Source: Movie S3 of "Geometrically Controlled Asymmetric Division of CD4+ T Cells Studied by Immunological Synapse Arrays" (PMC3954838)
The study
The authors print glass coverslips with a regular array of small spots carrying anti-CD3 and anti-CD28 (activation sites), coat the surface between them with the adhesion molecule ICAM-1 (adhesion field), and seed primary mouse CD4+ T cells on them. They vary spot size and spacing and study how the T cells divide.

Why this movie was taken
It is one of three example live recordings of dividing T cells, made because fixed snapshots could mislead about a dynamic process. Cells from C57BL/6 mice were cultured on the array for 32 h, then positions with cells in mitosis were filmed at 37°C and 5% CO2. Grey is differential interference contrast (DIC); red is the fluorescence of the activation sites, not a cell marker. Live imaging used 10 µm sites spaced 15 or 25 µm apart; by the scale bar this looks like 25 µm. One image every 30 s; clock in hr:min, 00:00 to 01:30. Scale bar 10 µm. Arrows point out the cell or cells to follow.

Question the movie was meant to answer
How do a dividing T cell and its daughters behave relative to the activation sites during and after cytokinesis?

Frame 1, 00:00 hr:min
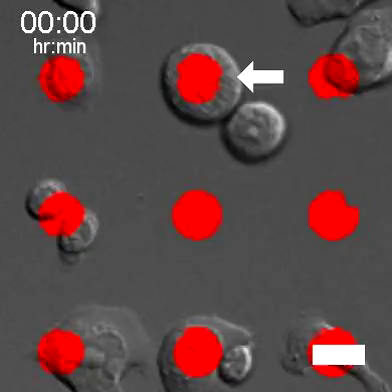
The arrowed CD4+ T cell is probably in mitosis before cytokinesis. It has rounded into a smooth, thick sphere about 15 µm across, centred over one activation site, with no cleavage furrow. The site's fluorescence hides the middle of the cell, so its chromosomes and exact stage cannot be read.

On this surface, anti-CD3 triggers the T cell receptor complex and anti-CD28 supplies costimulation, but only within the 10 µm spots. Between them, ICAM-1 binds the integrin LFA-1, giving the cells traction to crawl without that activating signal. From other work, T cells stop and build a synapse-like contact where the receptor is triggered, then grow into large blasts and divide after a day or more, which fits the 32 h of culture here. Several neighbours show the interphase form, flattened over or beside sites with thin, spread lamellae. Mitotic cells typically round up by dismantling adhesions and stiffening their actomyosin cortex.

A smaller round cell touches the arrowed one but lies off any site; its state is unclear. Two small cells share another site and could be sisters, though their origin was not filmed.

The test is whether division loosens the hold of the site, and whether both daughters stay, leave or find different sites.

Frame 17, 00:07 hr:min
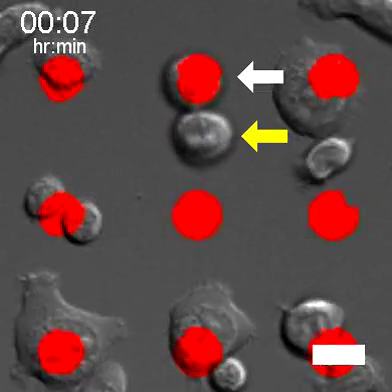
The T cell has gone through cytokinesis in about five minutes, confirming that it was mitotic. It elongates by 00:02, a furrow pinches its middle at 00:03, and by 00:05 two rounded daughters sit side by side. Each is about 11 µm across, roughly what an even split of a 15 µm sphere gives. Anaphase spindle elongation probably stretched the cell, and an actomyosin ring, positioned by RhoA signalling from the spindle midzone, then closed the furrow. Whether a thin midbody bridge still links the daughters cannot be seen.

The division lies parallel to the surface, and one pole stayed over the activation site while the other extended onto ICAM-1. One daughter therefore inherits the anti-CD3/CD28 contact and its sister starts without it, though both remain round and neither has crawled. This is an initial placement, not yet a choice.

The smaller round neighbour separated by 00:01 and probably spread and crawled off at 00:03, so it was likely not dividing.

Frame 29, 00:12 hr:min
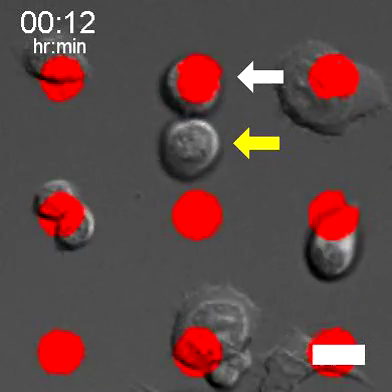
The daughters are in an early post-cytokinetic pause. Both stay broadly rounded and neither spreads lamellae or crawls. One remains over the inherited anti-CD3/CD28 site, while its sister puts out brief bleb-like bulges at 00:07-00:08, probably where the cortex is still relaxing after division, then rounds again and shifts only 2-3 µm farther onto ICAM-1, toward the next, empty site. The off-site daughter's interior changes from a transverse band to a finer granular texture, perhaps because chromatin is decondensing and the nucleus re-forming. The two cells still abut, so a midbody tether could be limiting their separation, though none is resolved.

The daughters' lack of crawling contrasts with the neighbours. A small polarized cell, probably one individual throughout, crosses the field at over 10 µm/min, as LFA-1 on ICAM-1 would allow, and a large spread cell leaves its activation site within about four minutes. Activation sites therefore do not hold interphase cells indefinitely, and the daughters' immobility probably reflects incomplete re-adhesion and repolarization rather than site capture alone.

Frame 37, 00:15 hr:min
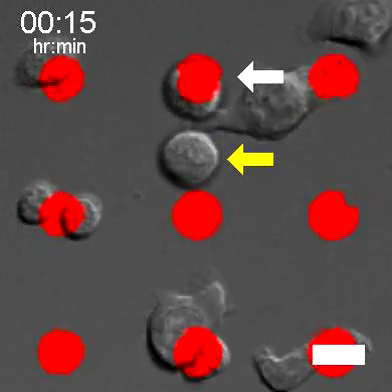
The two daughters are coming apart while both are still rounded. The sister on ICAM-1 moves about 2 µm farther away, opening a narrow gap and bringing its edge to the rim of the next, empty activation site. The other daughter keeps its place on the inherited site. The off-site cell shows no leading lamella, so it probably drifts as its adhesions re-form rather than crawling toward the site. At 00:14 a faint bright spot lies in the opening gap, which may be the first glimpse of a midbody bridge, but a neighbour's lamella obscures it by 00:15.

The gap begins to open before that large spread neighbour reaches it. The T cell shifts off its own site, its rear still touching, and by 00:15 extends a lamella between the sisters, so it may now push them. A second T cell rounds beside a site, respreads and leaves at over 10 µm/min, showing that site contact alone does not stop a motile cell. The two small cells sharing another site shift a little around it but stay attached on opposite sides, as at the start.

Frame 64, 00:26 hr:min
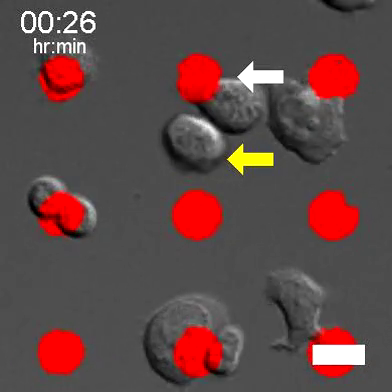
The daughter that inherited the anti-CD3/CD28 site is now leaving it, so inheriting the contact did not fix its position. It holds until about 00:19, then slides roughly 8 µm onto ICAM-1 at 1-2 µm/min, and by 00:24 only its margin touches the site. It stays compact with no broad lamella, so it is probably regaining motility through LFA-1 while still rounded.

Its sister reaches the rim of the next site but does not advance over it. From about 00:19 it moves some 3 µm back, later elongates and meets the first daughter again on ICAM-1, with a thin skirt at its far edge that may be early spreading. From 00:15 to about 00:20 a strand 2-3 µm long, with a bright bead-like spot, joins the daughters across the gap, and the sister is notched beside it at 00:18-00:19. Because it is there when the gap first clears, before the cells touch again, it is probably the midbody bridge. It could help draw them together, though renewed cell-cell adhesion could too.

The large neighbour withdraws by 00:17, so pushing cannot explain the departure. It spreads symmetrically over its own site, as in a synapse, then shifts off again toward the daughters by 00:26.

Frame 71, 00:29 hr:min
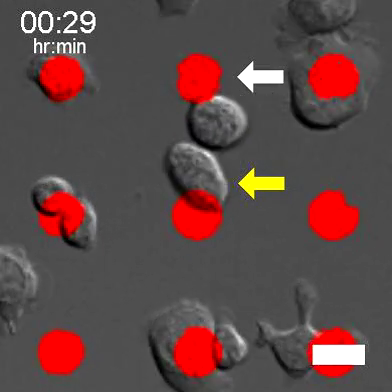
The daughter born off-site has now reached and begun to cover the neighbouring anti-CD3/CD28 site, going beyond its earlier approach to the rim. Until 00:28 it stays on ICAM-1, denting where its sister presses against it and putting out a small protrusion. It then returns to the site's rim at 00:29 and, within about 30 s, elongates and advances its front roughly 4 µm over the site. That burst suggests recovered polarity and LFA-1-based traction. Because the antibodies are fixed to the glass, the cell probably found the site by contact rather than by sensing it from afar. Receptor triggering may now slow it, but this is early engagement, not yet a stable synapse.

The other daughter stretches back to its inherited site at 00:27, then the trailing part retracts and the cell rounds up at the rim. This looks like a last adhesion letting go, though contact may persist.

The large neighbour moves back over its own site and spreads there, showing that an interphase T cell can leave a site and re-engage it.

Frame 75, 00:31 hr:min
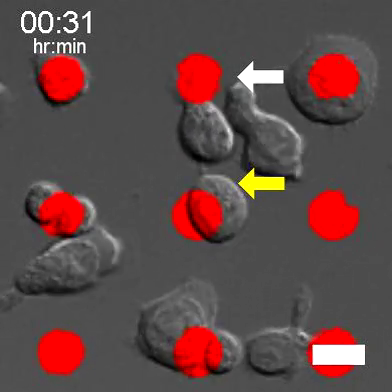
The daughter born off-site is now establishing itself on the neighbouring anti-CD3/CD28 site. Over about 90 s it swings round, and its body covers more than half the site while spreading into a broader, smoother disc that still overhangs ICAM-1. T cell receptor triggering is probably converting its crawl into a contact-centred spread, but the cell remains off-centre, so arrest is not yet shown.

Its sister narrows toward the inherited site, its tapered end meeting the rim, so my suggestion of a last adhesion letting go now looks premature: it may be holding on or re-engaging. As a 2-3 µm gap opens between the daughters, a faint strand spans it by 00:31. This strengthens the case for a persistent midbody bridge, though a membrane tether would look similar.

A polarized T cell passes at roughly 20 µm/min, brushing the inherited site at 00:30 without stopping, so brief edge contact does not capture it. The large neighbour meanwhile spreads into a nearly symmetrical, synapse-like disc on its own site.

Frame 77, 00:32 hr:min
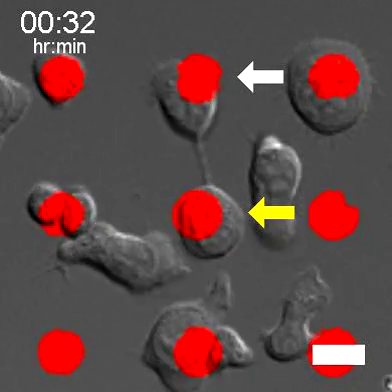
The two daughters are now actively pulling apart onto separate anti-CD3/CD28 sites while still joined, so cytokinesis has not ended in abscission. The strand between them lengthens from about 3 to 5 and then 9 µm within a minute, staying straight and continuous. This supports a midbody bridge persisting some 27 minutes after furrowing, although T cells can also draw membrane nanotubes after contact and no microtubule marker separates the two.

The first daughter supplies most of the pull. It sends a narrow protrusion past its inherited site onto ICAM-1, broadens it into a lamella, and draws its body back over the site as its rear tapers into the strand. Its earlier departure was therefore an excursion, not a final exit. LFA-1 traction probably drives this, with receptor triggering favouring re-spreading there.

Its sister shifts 2-3 µm farther over the neighbouring site, now covering most of it, and stays disc-like, consistent with capture.

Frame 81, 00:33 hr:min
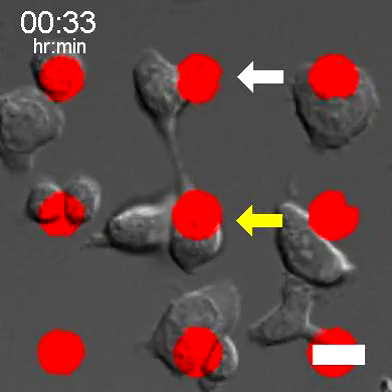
The first daughter is leaving its inherited anti-CD3/CD28 site again, so the re-spreading I credited partly to receptor triggering now looks more like transit. Its ruffling lamella on ICAM-1 becomes the front of a teardrop-shaped cell, and the body shifts about 6 µm in 90 s until only its flank and a short process touch the site. LFA-1 traction seems to be outcompeting the stop signal. The strand lengthens from about 9 to 12 µm, swings with the moving cell and flares where it joins each daughter, suggesting a pliable bridge under tension, with no abscission.

The sister keeps the neighbouring site despite a collision. A polarized T cell presses into it, forming a straight interface, then draws back slightly and lays a lamella against the site's rim. The sister narrows, centres beneath the strand and gains a pointed far end, probably through bridge tension, crowding or returning polarity.

Elsewhere, the synapse-like neighbour slides off-centre, and another motile cell skirts an empty site after overlapping it.

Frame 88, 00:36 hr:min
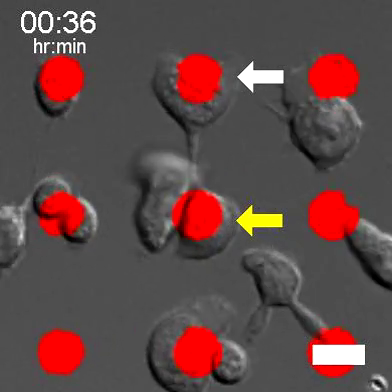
The two daughters now occupy separate anti-CD3/CD28 sites, still joined, so my reading that the first daughter was leaving was premature. It stays at the site's flank until about 00:34, with a bulge of cell body drawn toward its sister. By 00:35 it sends a lamella across the site, and within about a minute it spreads into a broad disc centred there, tapering only into the strand. Receptor triggering probably helped turn the transit into re-spreading, though one centred minute does not show a stable arrest.

The thin part of the strand is only about 8 µm long at 00:34, while the bulge occupies its base, then about 12 µm at 00:35 and 10-12 µm at 00:36. It straightens along the line between the sites without shortening steadily, so bridge tension may have guided the return but shows little sign of reeling the cell back. Abscission is still not visible.

The sister puts out its own lamella at 00:35 and broadens on its site, despite a motile T cell that repeatedly rounds, re-extends and presses against it, its blurred front probably lifted off the glass. Crowding does not dislodge it. The large neighbour, by contrast, slides almost entirely off its site.

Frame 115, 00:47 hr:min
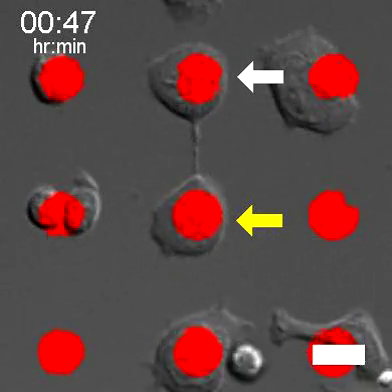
The two daughters keep returning to separate anti-CD3/CD28 sites while a strand still joins them, so the sites bias their positions without locking them in place. From 00:37 to 00:39 the sister rounds up and shifts sideways, uncovering part of its site on the flank where a motile T cell presses. The first daughter narrows by 00:38, lies compact and mostly off the inherited site on the side facing its sister at 00:40, and is back by 00:42. At 00:46 the sister makes the matching move: it slides several micrometres toward the first daughter, then re-spreads over its own site by 00:47. Because the two larger excursions point inward, tension in the bridge probably helps pull each cell off, and receptor triggering plus LFA-1 adhesion helps it re-spread.

The strand is hidden during the crowding at 00:40 but otherwise persists, at about 13 µm at 00:43, 7-8 µm at 00:46 and about 10 µm now. A midbody bridge some 43 minutes after furrowing remains likelier than a re-formed nanotube, and abscission is still not visible.

The colliding T cell crawls away past the first daughter by 00:44, without displacing either cell permanently.

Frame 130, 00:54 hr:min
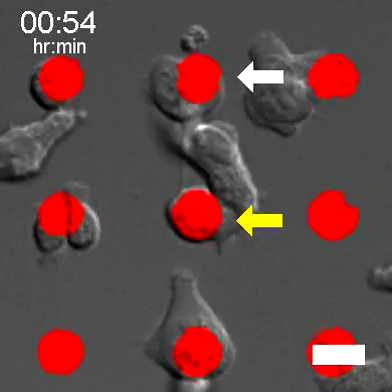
The daughters still hover over separate anti-CD3/CD28 sites, and the strand joining them stretches and shortens with their movements. It lengthens from about 10 to 15 µm by 00:48-00:49 as the daughter nearer the site-sharing pair extends and shifts outward onto ICAM-1. That cell then slides inward by 00:51, partly uncovering its site, and the strand shortens to 8-9 µm. By 00:52 it has moved outward again, and by 00:54 it is compact and recentred. The other daughter moves from one flank of its site to the other without leaving. My inward-only pattern therefore no longer holds: each cell's own protrusion and LFA-1 traction probably drive much of this wandering, with bridge tension and receptor engagement limiting it.

The strand looks finer by 00:54, perhaps from thinning or a focus change. A passing T cell now covers part of it, so abscission is not established about 50 minutes after furrowing. This T cell and another motile cell brush occupied sites without settling, and neither displaces a daughter lastingly.

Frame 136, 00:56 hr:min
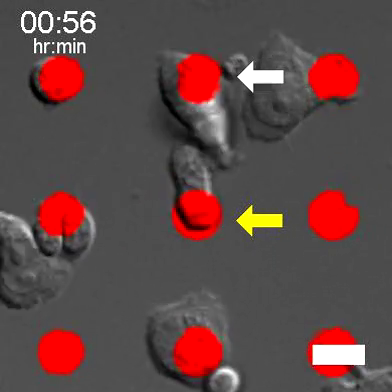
The daughter nearest the site-sharing pair is being drawn, or is crawling, off its anti-CD3/CD28 site toward its sister, so its recentring at 00:54 was brief. It first shifts sideways, uncovering one flank of the site and briefly spreading a thin lamella onto ICAM-1. From about 00:55 the base of the strand thickens into a lobe, and within a minute the cell has pushed a broad extension about 9 µm past the rim, its rear still over most of the site. Because cytoplasm enters where the strand attached, tension in a surviving bridge probably guides the move, though its own LFA-1-supported protrusion could do the same.

The motile T cell shortens and crowds against, or partly over, the other daughter at its site, blurring their boundary. That daughter still appears to occupy the site, but the strand cannot be resolved, so abscission remains undecided. Another motile cell presses against the site-sharing pair without separating them or displacing them from their site.

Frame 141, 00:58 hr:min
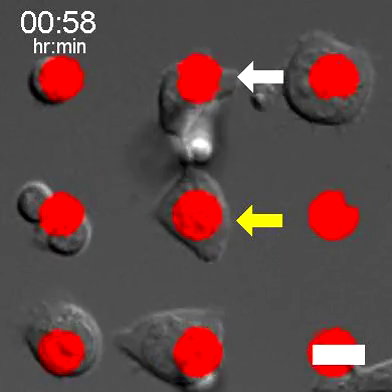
The daughter nearest the site-sharing pair reverses its excursion and re-spreads on its anti-CD3/CD28 site, so the move toward its sister I described at 00:56 was brief. At 00:57 its inward lobe shortens as a thin lamella appears at the site's far flank. By 00:58 the cell is broad, flat and centred, tapering toward its sister and putting out a blunt extension on the opposite side. Receptor triggering plus LFA-1 adhesion probably drives this re-spreading.

The other daughter kept its site through the crowding. As the motile T cell lifts partly off the glass, its body blurred, this daughter shows a pointed tip aligned with a fine line along the intruder and its sister's apex. A bridge therefore probably survives some 54 minutes after furrowing, with the intruder perhaps snagged on it, though continuity is not resolved.

The cell that pressed on the pair reaches an empty site, overshoots, then spreads over it by 00:58, while the large neighbour recentres as a synapse-like disc. Both show interphase cells engaging sites, though not yet lasting arrest.

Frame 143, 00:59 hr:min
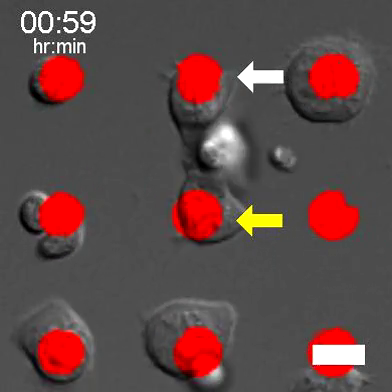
The two daughters keep their anti-CD3/CD28 sites while the intruding T cell behaves as if snagged on the link between them. Its body, blurred and probably lifted off the glass, swings out on the side facing the site-sharing pair, then within about 30 s lies on the opposite side, while its attached end stays near the strand. This pivoting strengthens my suggestion of snagging, though it could be adhering to a daughter instead. Tapered ends of both daughters point at each other beside it, so a bridge probably persists about 55 minutes after furrowing, but continuity is still not resolved.

The daughter nearest the pair pulls in its outward extension and shifts sideways, uncovering one edge of its site as a lamella spreads on ICAM-1. Its sister extends and retracts a side protrusion, then rounds up, its body bulging toward the strand. Both seem to probe with LFA-1 traction while receptor contact limits their wandering.

The recent arrival centres on its site as a disc, then pushes out a blunt edge. The large T cell long resident on the next site throws out a lobe onto ICAM-1 and withdraws it within about 30 s, so older contacts also probe without leaving.

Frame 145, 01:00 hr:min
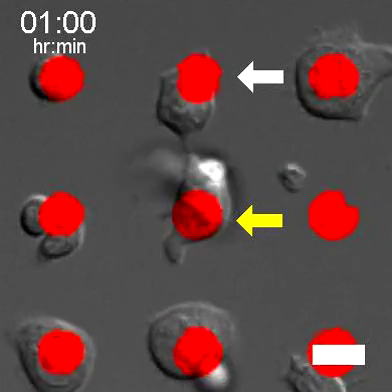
The link between the daughters has come back into view, about 56 minutes after furrowing, which favours a surviving bridge over completed abscission. The daughter farther from the site-sharing pair draws its inward extension back into a compact body with a sharp apex. From that apex a fine strand spans about 4 µm and appears to continue along the intruder's edge toward the sister. Its last stretch is hidden, so attachment to the intruder remains possible.

That daughter shifts 2-3 µm sideways onto ICAM-1 yet still overlaps its anti-CD3/CD28 site. The sister loses its side lamella and puts out a blunt process on the side away from the strand, probably probing through LFA-1. The intruder now crowds against or over it, one blurred part swinging toward the pair, as a cell snagged on the link might, but their boundary is unclear.

The large neighbour breaks its disc symmetry with a pointed lamella reaching away from the daughters while keeping its site, so the synapse-like state remains reversible.

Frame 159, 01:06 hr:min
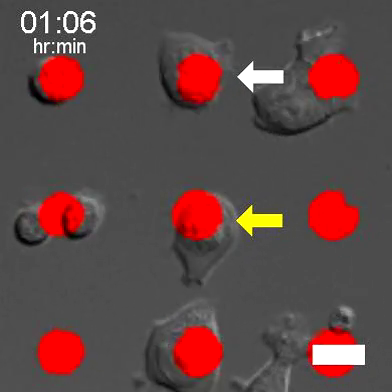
The daughters have probably completed abscission, about an hour after furrowing. As the intruding T cell pulls away, the strand is clearly continuous between them, about 14 µm at 01:01 and 10 µm at 01:03, confirming that the link survived the crowding. A small bead on it at 01:02-01:03 may be the midbody. The strand then fades to a faint thread as the gap closes to about 6 µm at 01:03 and 4 µm at 01:04, with a stub on one daughter and a knob on its sister's tip; by 01:05 the gap is empty. The link is thus lost as the daughters approach, not as they stretch it. In HeLa cells, slack in the bridge promotes ESCRT-III scission (PMC9730121), which would fit, but weakening by earlier pulling is possible; DIC cannot tell these apart.

The intruder's trailing end stays attached beside one daughter until about 01:02 while the strand remains straight, so adhesion to that daughter now looks likelier than the snagging I proposed.

Once separated, neither daughter leaves its anti-CD3/CD28 site. The one nearest the site-sharing pair extends toward its sister, then reverses by 01:06, reaching about 8 µm the other way. The sister narrows at its site's flank while another T cell touches it, then re-spreads. Receptor triggering probably retains both without a bridge. Meanwhile, the large neighbour beside the sister slides mostly off its own site.

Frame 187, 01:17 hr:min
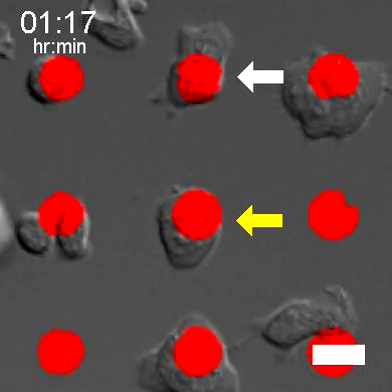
With no strand visible between them, both daughters still wander around their anti-CD3/CD28 sites without leaving. The daughter nearest the site-sharing pair swings almost entirely off toward that pair at 01:08, recentres by 01:09, shifts toward its sister at 01:12, and then returns and re-extends by 01:15. Its sister pushes a lobe onto ICAM-1 at 01:09, recentres by 01:15 and extends away from it by 01:17, leaving small trailing processes. Bridge tension is therefore not needed for either the excursions or the returns. LFA-1 traction probably drives protrusion, while residual contact and receptor triggering favour re-spreading. This is confinement with continued motility, not arrest.

The large neighbour approaches the sister and then re-forms a broad disc over its own site, so older contacts also recover.

Elsewhere, two T cells touch at 01:14 and are joined by a strand of about 8 µm at 01:17. Contact alone may draw out such a tether, so the daughters' strand cannot be called a midbody bridge by appearance alone.

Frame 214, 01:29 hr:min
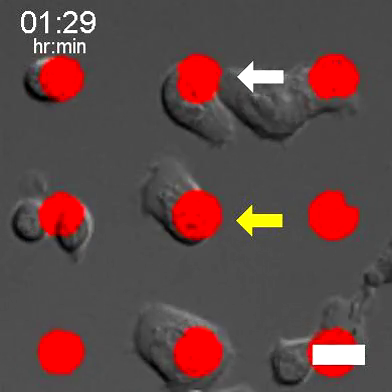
The two daughters remain confined to neighbouring anti-CD3/CD28 sites about 25 minutes after their link disappeared, each repeatedly probing ICAM-1 while its rear or flank stays on its site. The daughter nearest the site-sharing pair sends lobes in several directions, spreads into a centred disc at 01:27, and by 01:29 reaches about 8 µm past the rim. Its sister likewise extends in changing directions, becomes compact at 01:27, then reaches about 9 µm out at 01:29. LFA-1 traction probably drives these protrusions, while receptor triggering favours repeated recentring over persistent crawling.

Contact with other cells does not displace them. A motile T cell carrying a large vacuole-like body presses against one daughter at 01:21, then overlaps another site and leaves by 01:27, so the sites do not capture every cell. The large neighbour slides largely off its own site by 01:29 and abuts the sister, its rear still attached.

In the site-sharing pair, one cell roams over the site and returns to its flank, so sharing a site also allows movement.

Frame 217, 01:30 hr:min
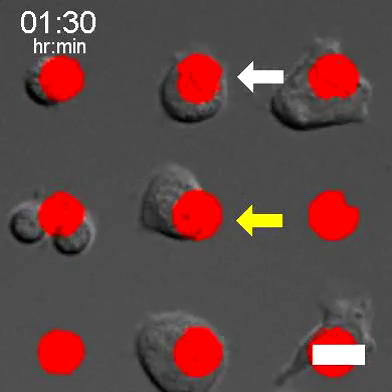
The daughter beside the large neighbour reverses its latest probe, while its sister stays polarized off-centre. The first pulls in its lobe within about a minute and becomes a compact, rounded cell over its anti-CD3/CD28 site, probably as rear actomyosin contraction and receptor engagement outweigh LFA-1 traction. The sister narrows and re-broadens its lamella on ICAM-1, its flank still on its site. The two therefore probe and recentre independently.

The large neighbour breaks contact with the first daughter and draws its body back over its own site, opening a gap of about 9 µm. Daughters and an interphase cell thus share the same reversible hold. In the site-sharing pair, the cell with a pointed tail rounds up, and both keep the site.

By the end, about 25 minutes after the strand vanished, the daughters occupy separate, neighbouring sites: one inherited, one reached after division. Division loosened but did not abolish site attachment here, although one division cannot show how typical this is or whether retention lasts.

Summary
Printed anti-CD3/anti-CD28 sites trigger the T cell receptor and CD28, while ICAM-1 between them supports LFA-1-dependent crawling, so a T cell's position reflects competition between stopping and moving. The arrowed CD4+ T cell, rounded over one site at 00:00, furrowed at 00:03 and formed two rounded daughters by 00:05. One kept the site and the other began on ICAM-1. After a pause of about 10 minutes they separated slightly, and a short strand, probably a midbody bridge, was visible between them from 00:15 to 00:20. The first daughter slid to the rim of its site by 00:24, and its sister advanced over the neighbouring site at 00:29. The strand was plain again as they pulled apart at 00:31-00:32. The first daughter re-spread on the inherited site by 00:36. Both then probed ICAM-1 and recentred repeatedly while the strand lengthened and shortened between roughly 8 and 15 µm. It was last clear at 01:03, a faint thread at 01:04 and gone by 01:05, probably through abscission. At 01:30 the daughters still held separate sites.

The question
The movie answers this clearly for one division, but only partly as a general rule. The mother stayed on her site through furrowing (00:00-00:05), and cytokinesis placed one daughter on it and the other beside it. Neither placement was final: the first daughter had nearly left by 00:24-00:29, while its sister moved onto the next site at 00:29. By 00:36 and 00:47 they occupied separate sites, still joined. After the strand vanished (01:04-01:05), both kept wandering yet remained associated with those sites to 01:30. Daughters can therefore regain motility, re-engage a site or reach a new one, and be held reversibly. This outcome is not universal: in the study's other two example recordings, both daughters or one of them moved away. One pair cannot give frequencies, and receptor signalling was not measured.

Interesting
1. The daughters stay linked for about an hour after furrowing while crawling and spreading (00:15, 00:32, 00:47, 01:03). The link fades as they approach each other, not at full stretch; in HeLa cells bridge tension delays abscission and slack promotes it (PMC9730121). A long-lived link could keep sisters near each other and perhaps let them share cytoplasm. I am fairly confident of the link and moderately confident that it is a midbody bridge: it is there when the daughters first part, and strands also join the daughters in both other recordings some 25 minutes or more after furrowing, but two other T cells here showed a strand after merely touching. Tubulin, MKLP1 and ESCRT-III imaging would identify it, and photobleaching would test exchange.

2. The daughters and a large interphase neighbour all slide off-centre and return. Retention may be a reversible balance between receptor-driven spreading and LFA-1 traction. The behaviour is clear but the mechanism is a guess. Calcium imaging, LFA-1 blockade and sites lacking anti-CD3 would test it.

3. One sister inherits the stimulated contact, while the other, though its rounded edge reaches the next site's rim at 00:14-00:19, advances over a site only about 24 minutes after the daughters form. This could create an early signalling difference, though the movie shows no difference in fate. The positional asymmetry is certain and its consequence speculative. Calcium or ERK reporters, followed by tracking each sister's fate, would test it.

